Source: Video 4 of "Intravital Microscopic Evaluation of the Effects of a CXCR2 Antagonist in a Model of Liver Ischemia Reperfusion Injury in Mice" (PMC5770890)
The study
The authors clamp the blood supply to the left and median lobes of the mouse liver for 60 min, release it (reperfusion), and follow injury and neutrophil behaviour at different times, with or without reparixin, a CXCR1/2 antagonist.

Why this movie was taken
It belongs to a descriptive set without mention of reparixin (sham, and 6, 12 and 24 h of reperfusion). By file number this is the 24 h one; no label in the frames confirms it. The exposed liver of an anaesthetised male Lysm-eGFP mouse is filmed by confocal intravital microscopy with a 10x objective. Green: eGFP, mainly neutrophils (settings chosen to exclude dim mononuclear cells). Red/orange: Sytox Orange, injected intravenously, marking extracellular DNA as a sign of cell death. Single panel; per the methods, 1 frame per min for 30 min. The caption gives a 100 µm scale bar, but none is visible in the frames supplied.

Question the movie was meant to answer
How are neutrophils distributed in the liver at this time after reperfusion, how do they move, and is there extracellular DNA, and where?

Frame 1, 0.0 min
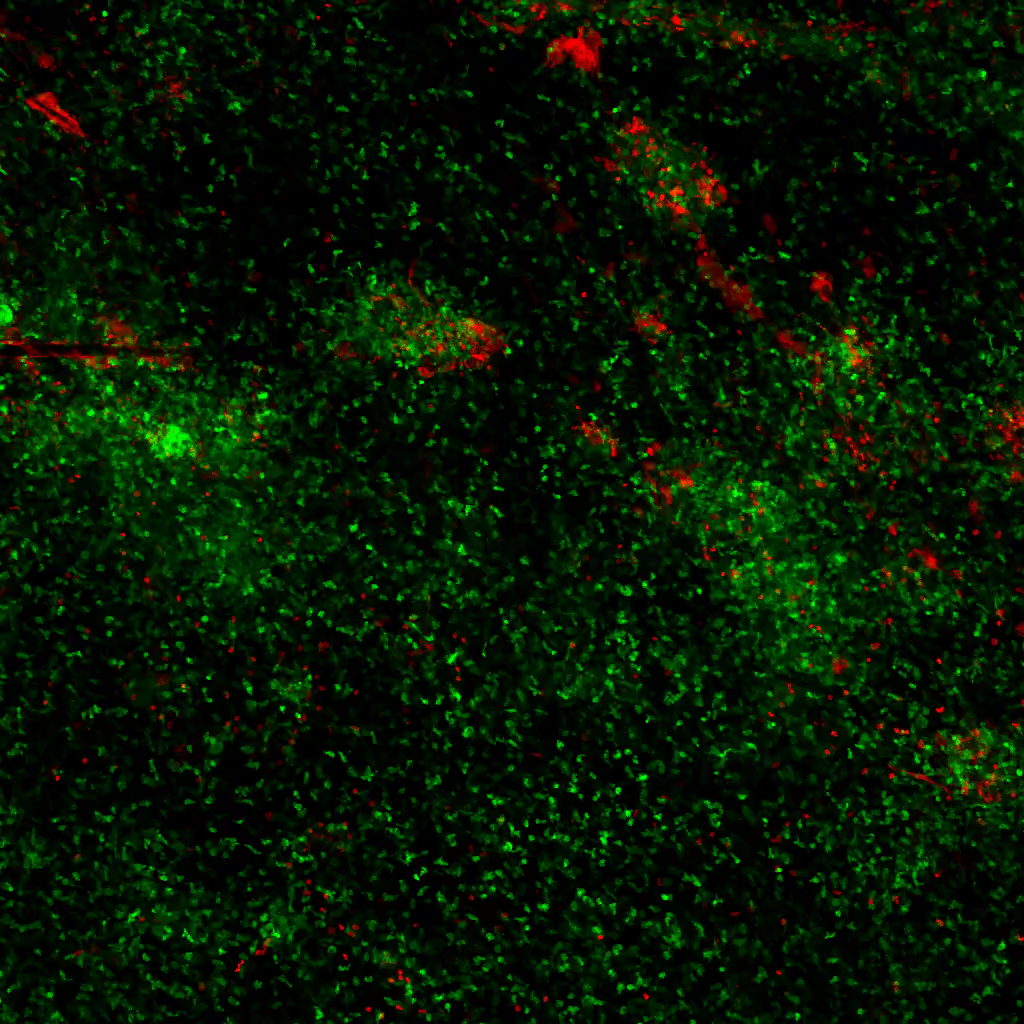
The liver lobe is a sheet of hepatocyte plates threaded by sinusoids, narrow capillaries that carry blood from portal to central veins and in health hold only scattered, passing neutrophils. After clamping and reflow, oxidant stress and energy failure kill hepatocytes and endothelium. In other sterile liver injuries, Kupffer cells and stressed tissue then present CXCR2 chemokines, and necrotic debris releases formyl peptides, which together draw neutrophils in and guide them to dead tissue. This movie asks where those cells sit, how they move, and whether DNA lies exposed.

The lobe is already heavily infiltrated: eGFP-bright neutrophils, many elongated or bent as if crawling or moulded by sinusoids, occupy almost the whole field. Their distribution is uneven, as they crowd into several dense, hazy foci, where out-of-focus cells probably add to the haze. Sytox, which intact membranes exclude, marks patches of dead tissue, several inside or beside these foci, plus many cell-sized dots that are probably single dead nuclei. Some patches hold few neutrophils, and one dense focus has little Sytox, so recruitment and death overlap only partly. The dye cannot tell necrotic hepatocyte DNA from neutrophil traps, and the straight paired streaks may be vessel walls or capsule. Motility cannot be judged yet.

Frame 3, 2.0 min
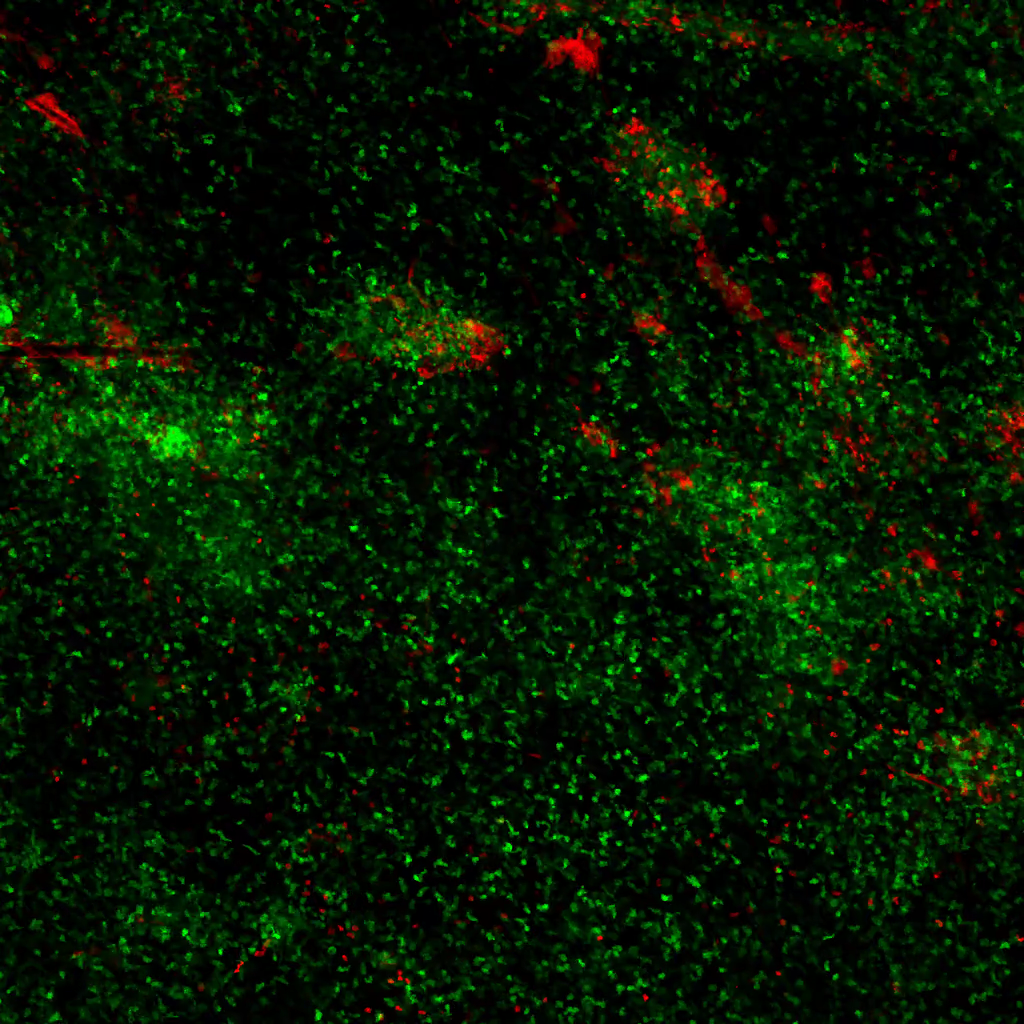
Most neutrophils in this infiltrate are arrested, and only a minority crawl. Over two minutes about three quarters of the eGFP-bright cells stay within half a cell width of where they began, equally in the dense foci and in the sparser tissue, while many change outline slightly. The Sytox patches and dots also stay put. The neutrophils are therefore probably adherent and probing inside sinusoids. In other sterile liver injuries, neutrophils crawl along sinusoids at several micrometres per minute, which would carry a cell about one or two body lengths in this time. Here few cells travel that far, so neighbours can be told apart despite the crowding.

The dense foci neither grow nor disperse clearly. The most compact one brightens only as much as the whole field does, which is no sign of recruitment. Cells there may be held by adhesion or local attractants. The exposed DNA shows no clear spread, so most of it predates filming, as expected if it lies in already dead tissue; its stability does not rule out traps anchored to vessel walls, which have been described in infected livers (PMC4389265).

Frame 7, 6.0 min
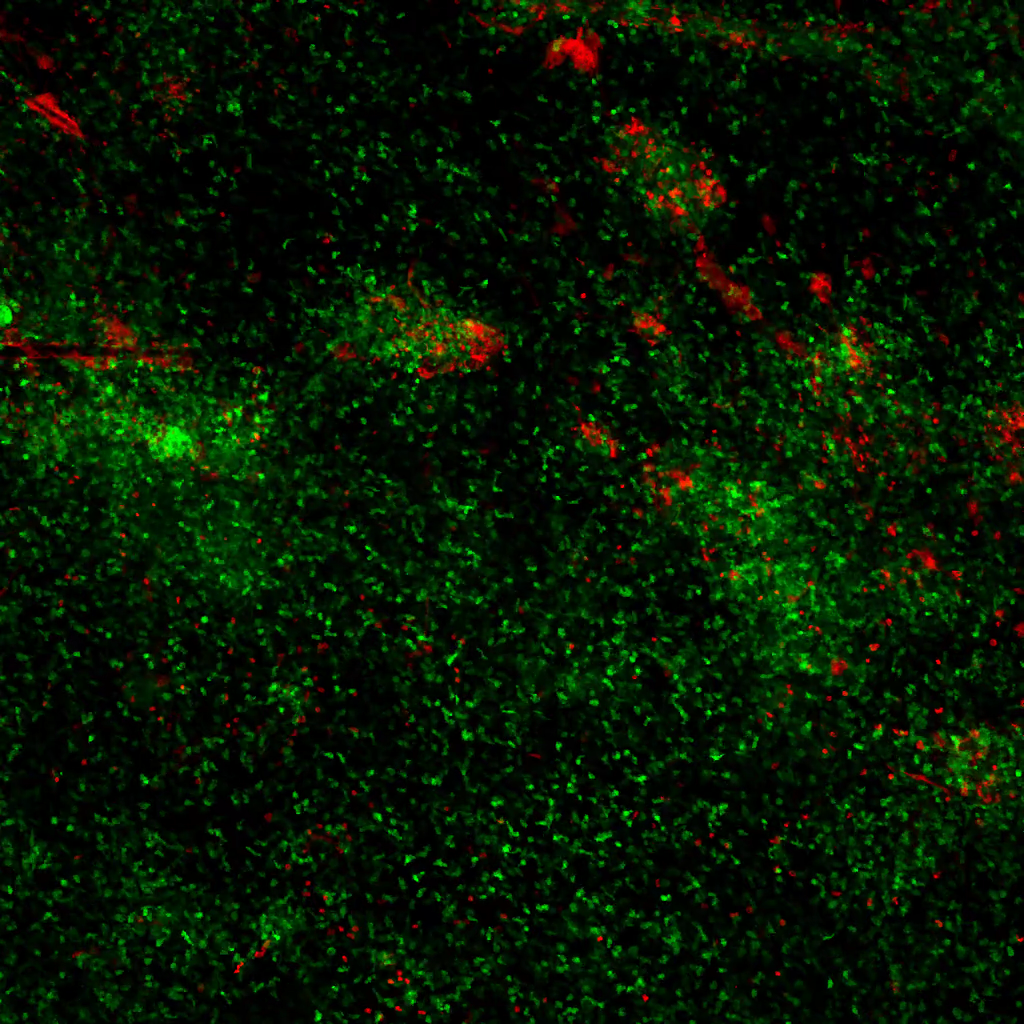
The infiltrate is near a steady state: most neutrophils hold their places while a minority move, and the population does not converge on any site. Over four minutes about seven in ten eGFP-bright cells stay within half a cell width, and the Sytox patches and most dots keep their positions. In other tissues, neutrophil swarms grow as early arrivals release leukotriene B4 and draw in more distant cells (PMC9038224). The dense foci here show no such growth, so they are probably established clusters, although four minutes cannot exclude slow turnover.

A few neutrophils do explore dead tissue. One already at the tip of the large upper Sytox patch lies over it throughout. On the elongated strip, a cell at the flank at 3 min overlies the wider segment by 6 min, and the part of the strip covered by bright eGFP rises from about 6 to 8 or 9%. These cells may have crawled onto the dead tissue, or may lie above or below it. Neither patch visibly shrinks, so the frames show no clearance of the exposed DNA.

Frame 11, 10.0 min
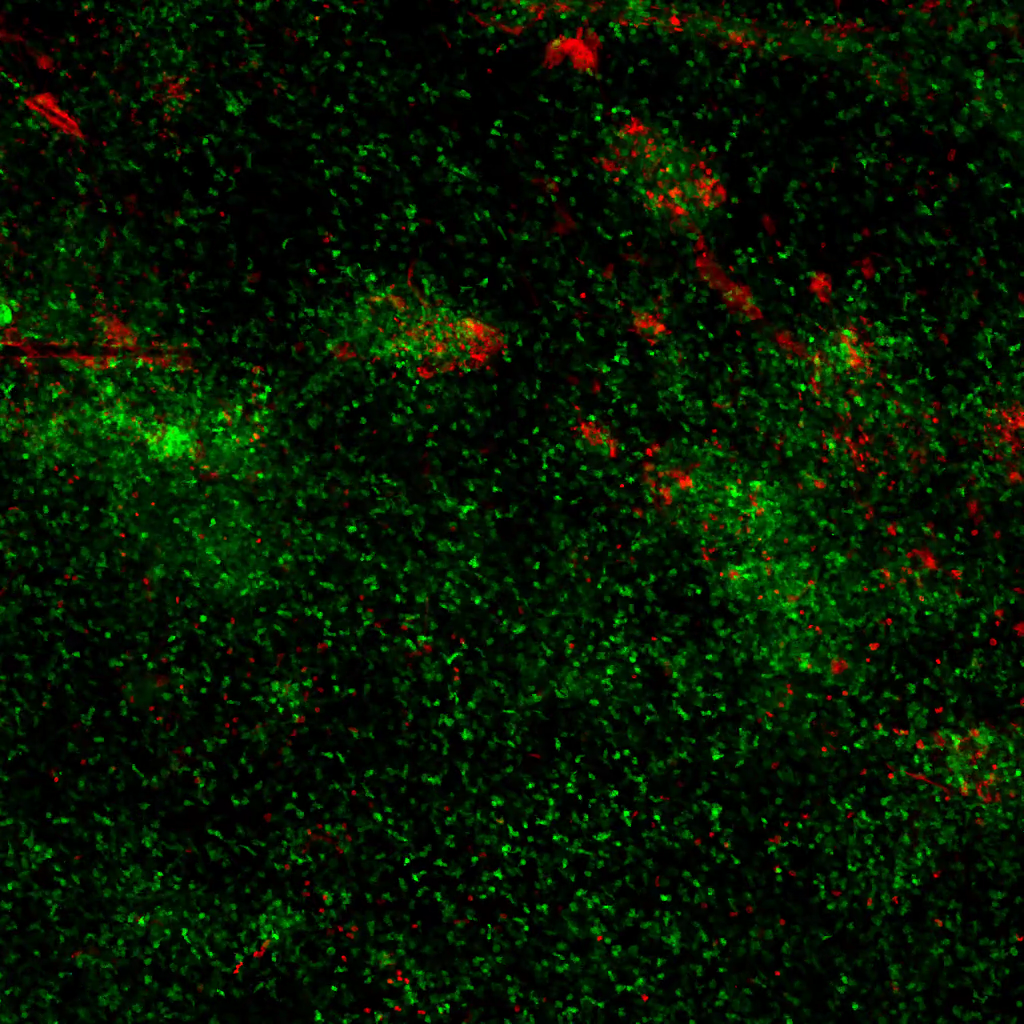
A small group of neutrophils packs together inside the large focus on the better-labelled side of the lobe, although the infiltrate as a whole shows no net recruitment. Between 8 and 10 min, irregular eGFP-bright cells beside a rounded Sytox patch come to form two short parallel bars, perhaps cells lining up in neighbouring sinusoids. A small loose cluster among Sytox dots, in the sparser tissue below the compact focus, also brightens by about 15%. Both changes are local: the dense foci do not enlarge and the field as a whole does not brighten, so adhesion or short-range attractants are likelier than a spreading swarm. About three quarters of the cells elsewhere keep their places.

Another neutrophil reaches the lower edge of the large upper Sytox patch by 10 min, while eGFP overlap on the strip stays level, so contact with dead tissue involves single cells and not an advancing front. The Sytox patches and most dots persist, with neither a wave of new death nor clearance. Because Sytox arrives by blood, poorly perfused tissue could contain dead cells that remain unlabelled, so dark areas are not necessarily healthy.

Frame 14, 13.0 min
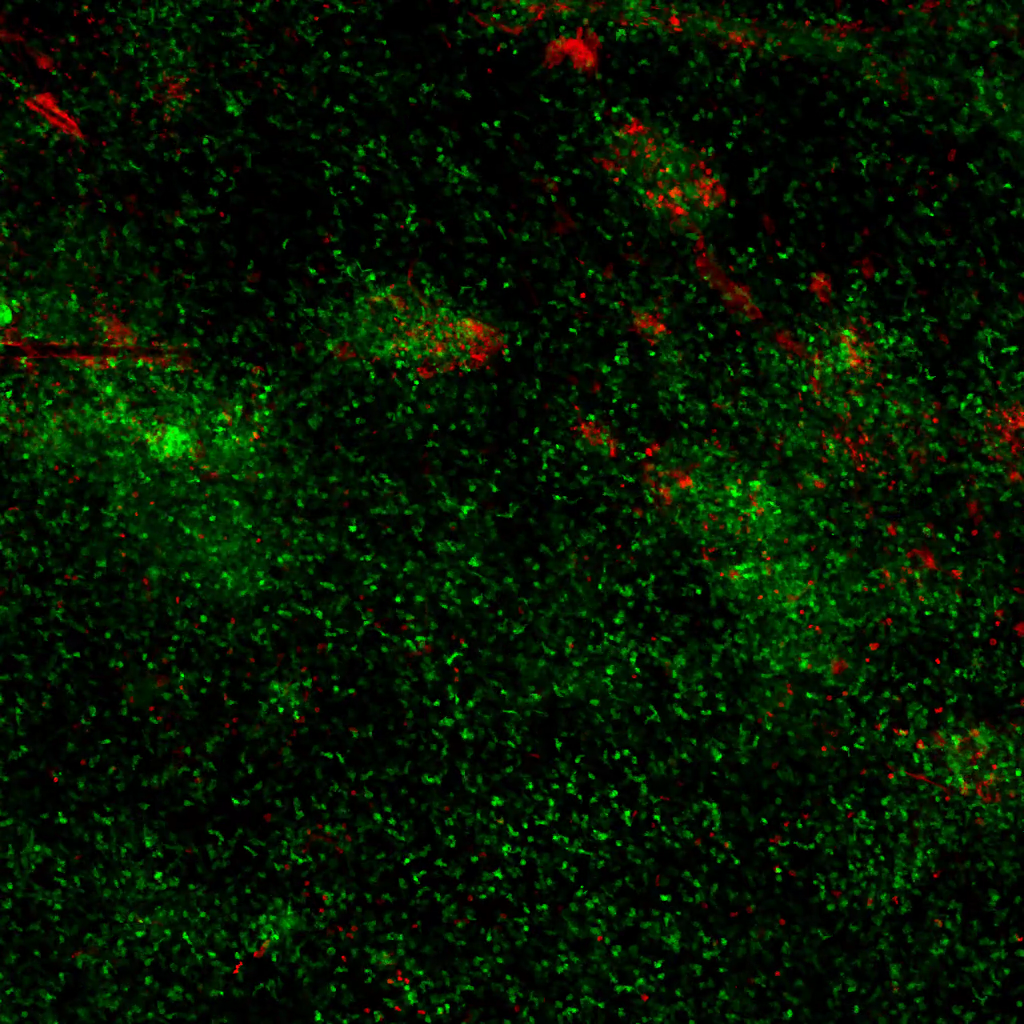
Arrest is the rule among these neutrophils. From 10 to 13 min about four in five eGFP-bright cells stay within half a cell width, in dense foci and sparser tissue alike. One elongated cell beside a few Sytox dots, away from the dense focus, is typical: it keeps nearly the same place while its shape changes slightly. Such cells are probably adherent and probing, held by integrins or, as shown in endotoxaemic and septic livers, by CD44 binding hyaluronan on sinusoidal endothelium (PMC4330908).

The paired bars in the large focus persist without spreading, and a neutrophil lies over the lower edge of the large upper Sytox patch by 13 min, so a few cells still settle or travel within a mostly fixed population.

Sytox dims across the field, by roughly a quarter on the strip and less on the upper patch, while eGFP falls only slightly. Structures far apart dim together and keep their general shape, so a small focus shift or a change in dye signal is likelier than neutrophils or nucleases clearing exposed DNA.

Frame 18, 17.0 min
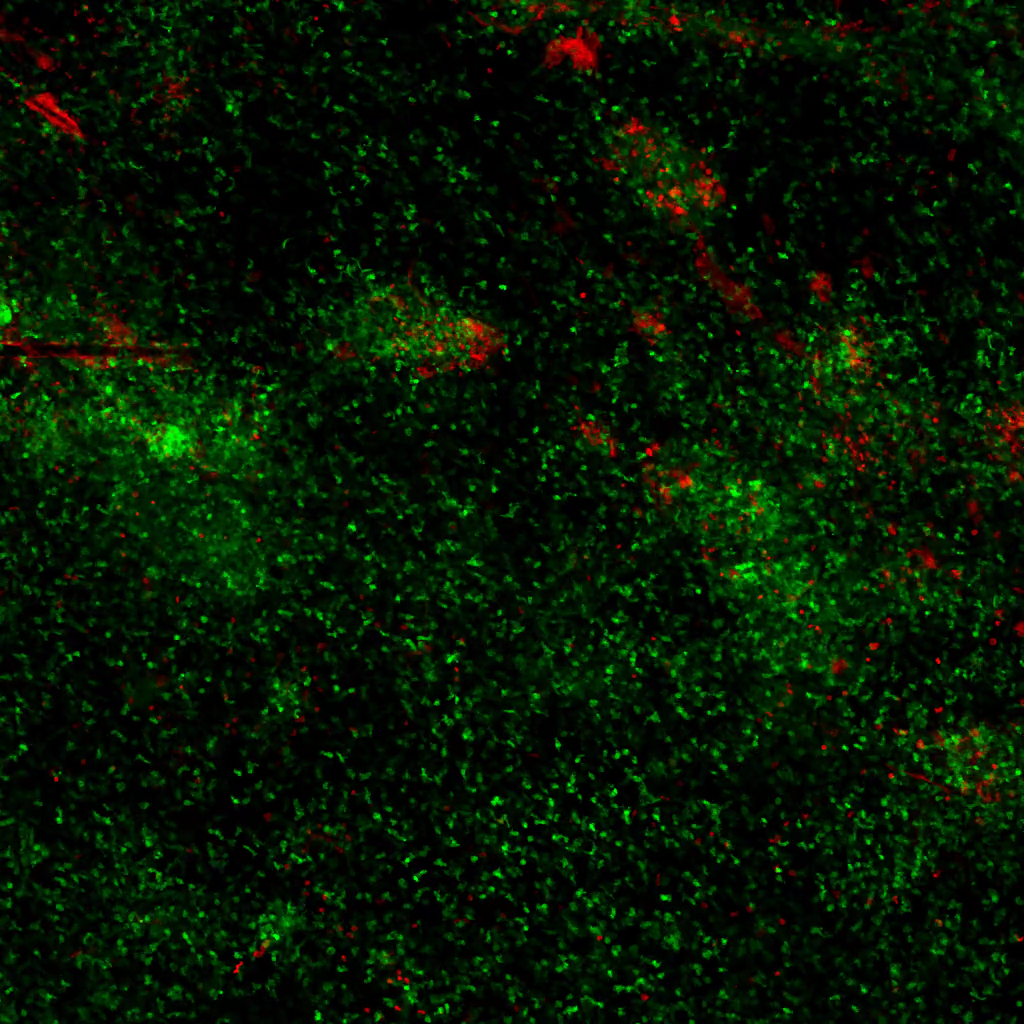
Neutrophils remain held in place throughout the lobe, so retention is not special to the dense foci. Over these four minutes about four in five eGFP-bright cells stay within half a cell width, in the foci and in the sparser tissue alike. What distinguishes the foci is crowding. In the large focus on the better-labelled side, the paired bars brighten while the field does not, so neutrophils there are probably packing more tightly, although movement in depth could contribute. Adhesion is the simplest explanation for the general arrest, though one neutrophil replacing another at the same spot would look identical. The foci do not enlarge.

The Sytox strip, broken into segments, still runs between two neutrophil-rich foci. Bright eGFP now covers less of it than at 13 min, so cells that lay over it have moved off, dimmed or changed depth, and they do not accumulate. The strip may follow a vessel with dead endothelium or DNA-containing clot, but its shape alone cannot establish that. Exposed DNA neither spreads nor is visibly cleared.

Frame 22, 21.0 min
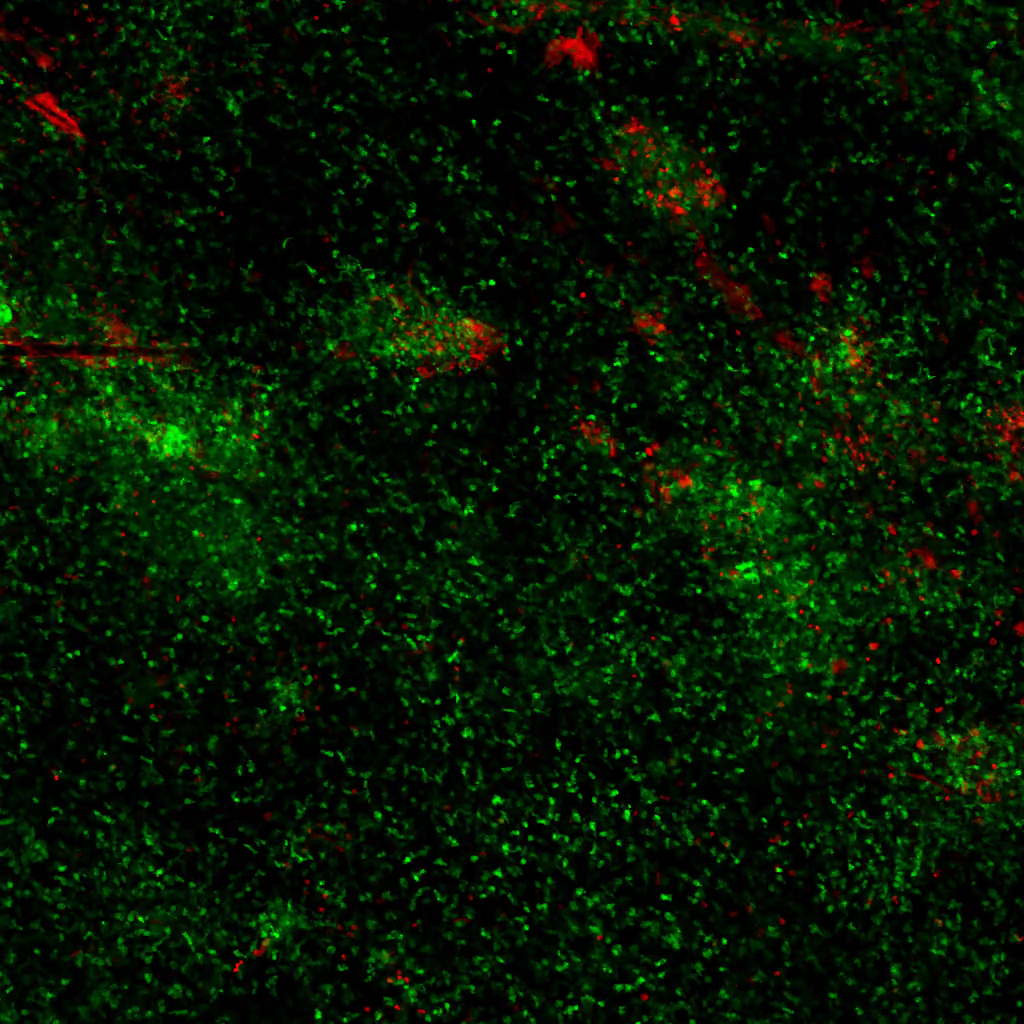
Neutrophils stay arrested across the lobe while a small group goes on concentrating inside the large focus. About four in five eGFP-bright cells hold their places for another four minutes, as often outside the foci as within them. The paired bars keep their position and brighten further while the field stays level, with little gain in area, which suggests neutrophils pressing together or moving into the focal plane more than a growing swarm. The minority that move have no evident shared destination, since no focus enlarges.

A cluster of Sytox dots just outside this focus keeps its spacing. The labelled DNA there is therefore anchored rather than drifting in blood, and the compact dots fit dead nuclei better than the DNA lining sinusoid walls described for neutrophil traps in infected livers (PMC4389265), although this resolution cannot exclude traps. Neutrophils do not gather around these dots, and the frames show no wave of new death or clearance.

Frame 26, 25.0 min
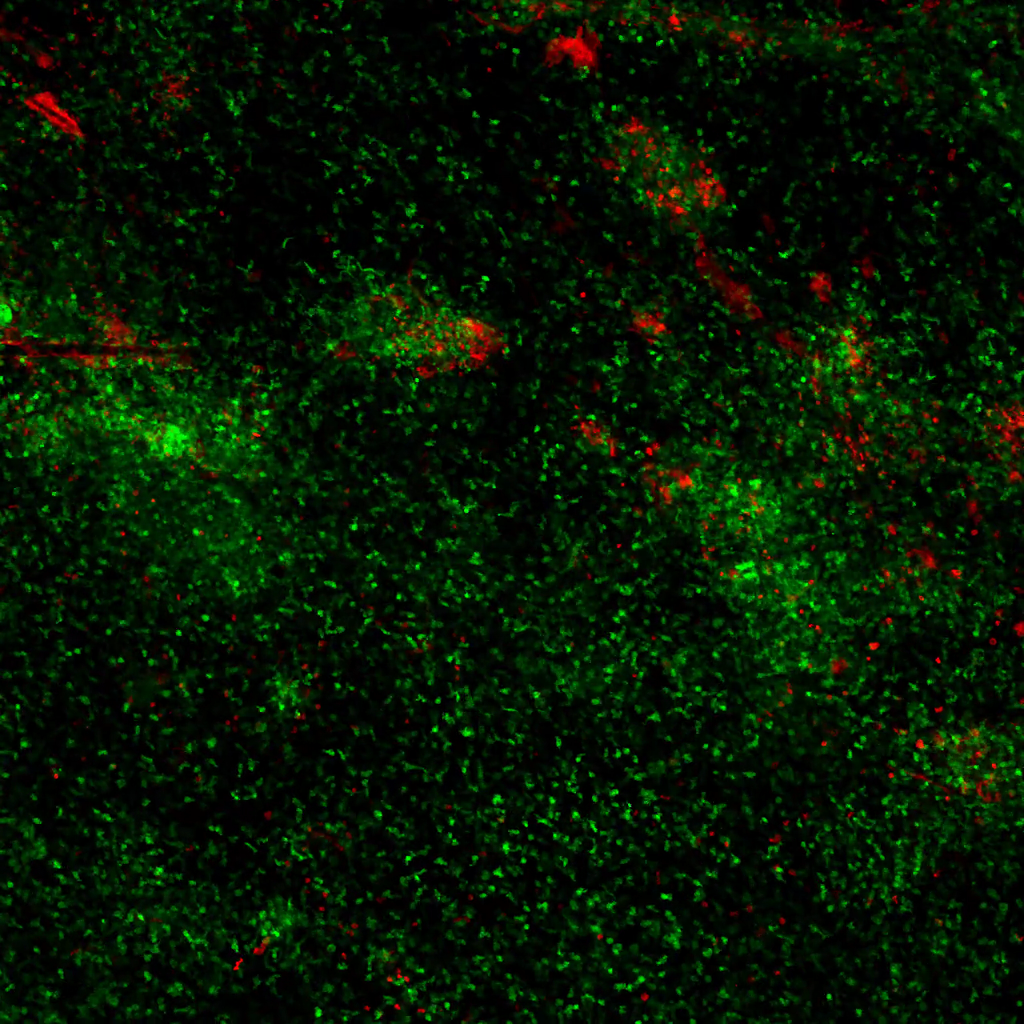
The neutrophil infiltrate remains in its steady state, and the holding of cells inside the large focus now looks durable. The same two bright eGFP groups have kept their places since 13 min, and the paired bars have nearly stopped brightening, so their packing did not progress into growing aggregation. The bars may be neutrophils packed in neighbouring sinusoids, though single cells are not resolved. Their retained cytosolic eGFP suggests largely intact membranes, because lysis, including lytic trap release, should let the protein leak away. They are therefore more likely living, adherent cells than corpses. Outside the foci most neutrophils are just as fixed. One exception is the small cluster ringed by Sytox dots below the compact focus: its core brightens by about 14% against 3% for the field, so a few neutrophils are probably gathering or packing there.

Beside the large focus, Sytox dots lined up in a short row stay fixed. Their alignment could reflect dead endothelial cells along a sinusoid or dead hepatocytes in a plate. Sytox brightens slightly across the field, which points to focus or dye signal and not to a burst of new death. The exposed DNA neither spreads nor visibly disappears.

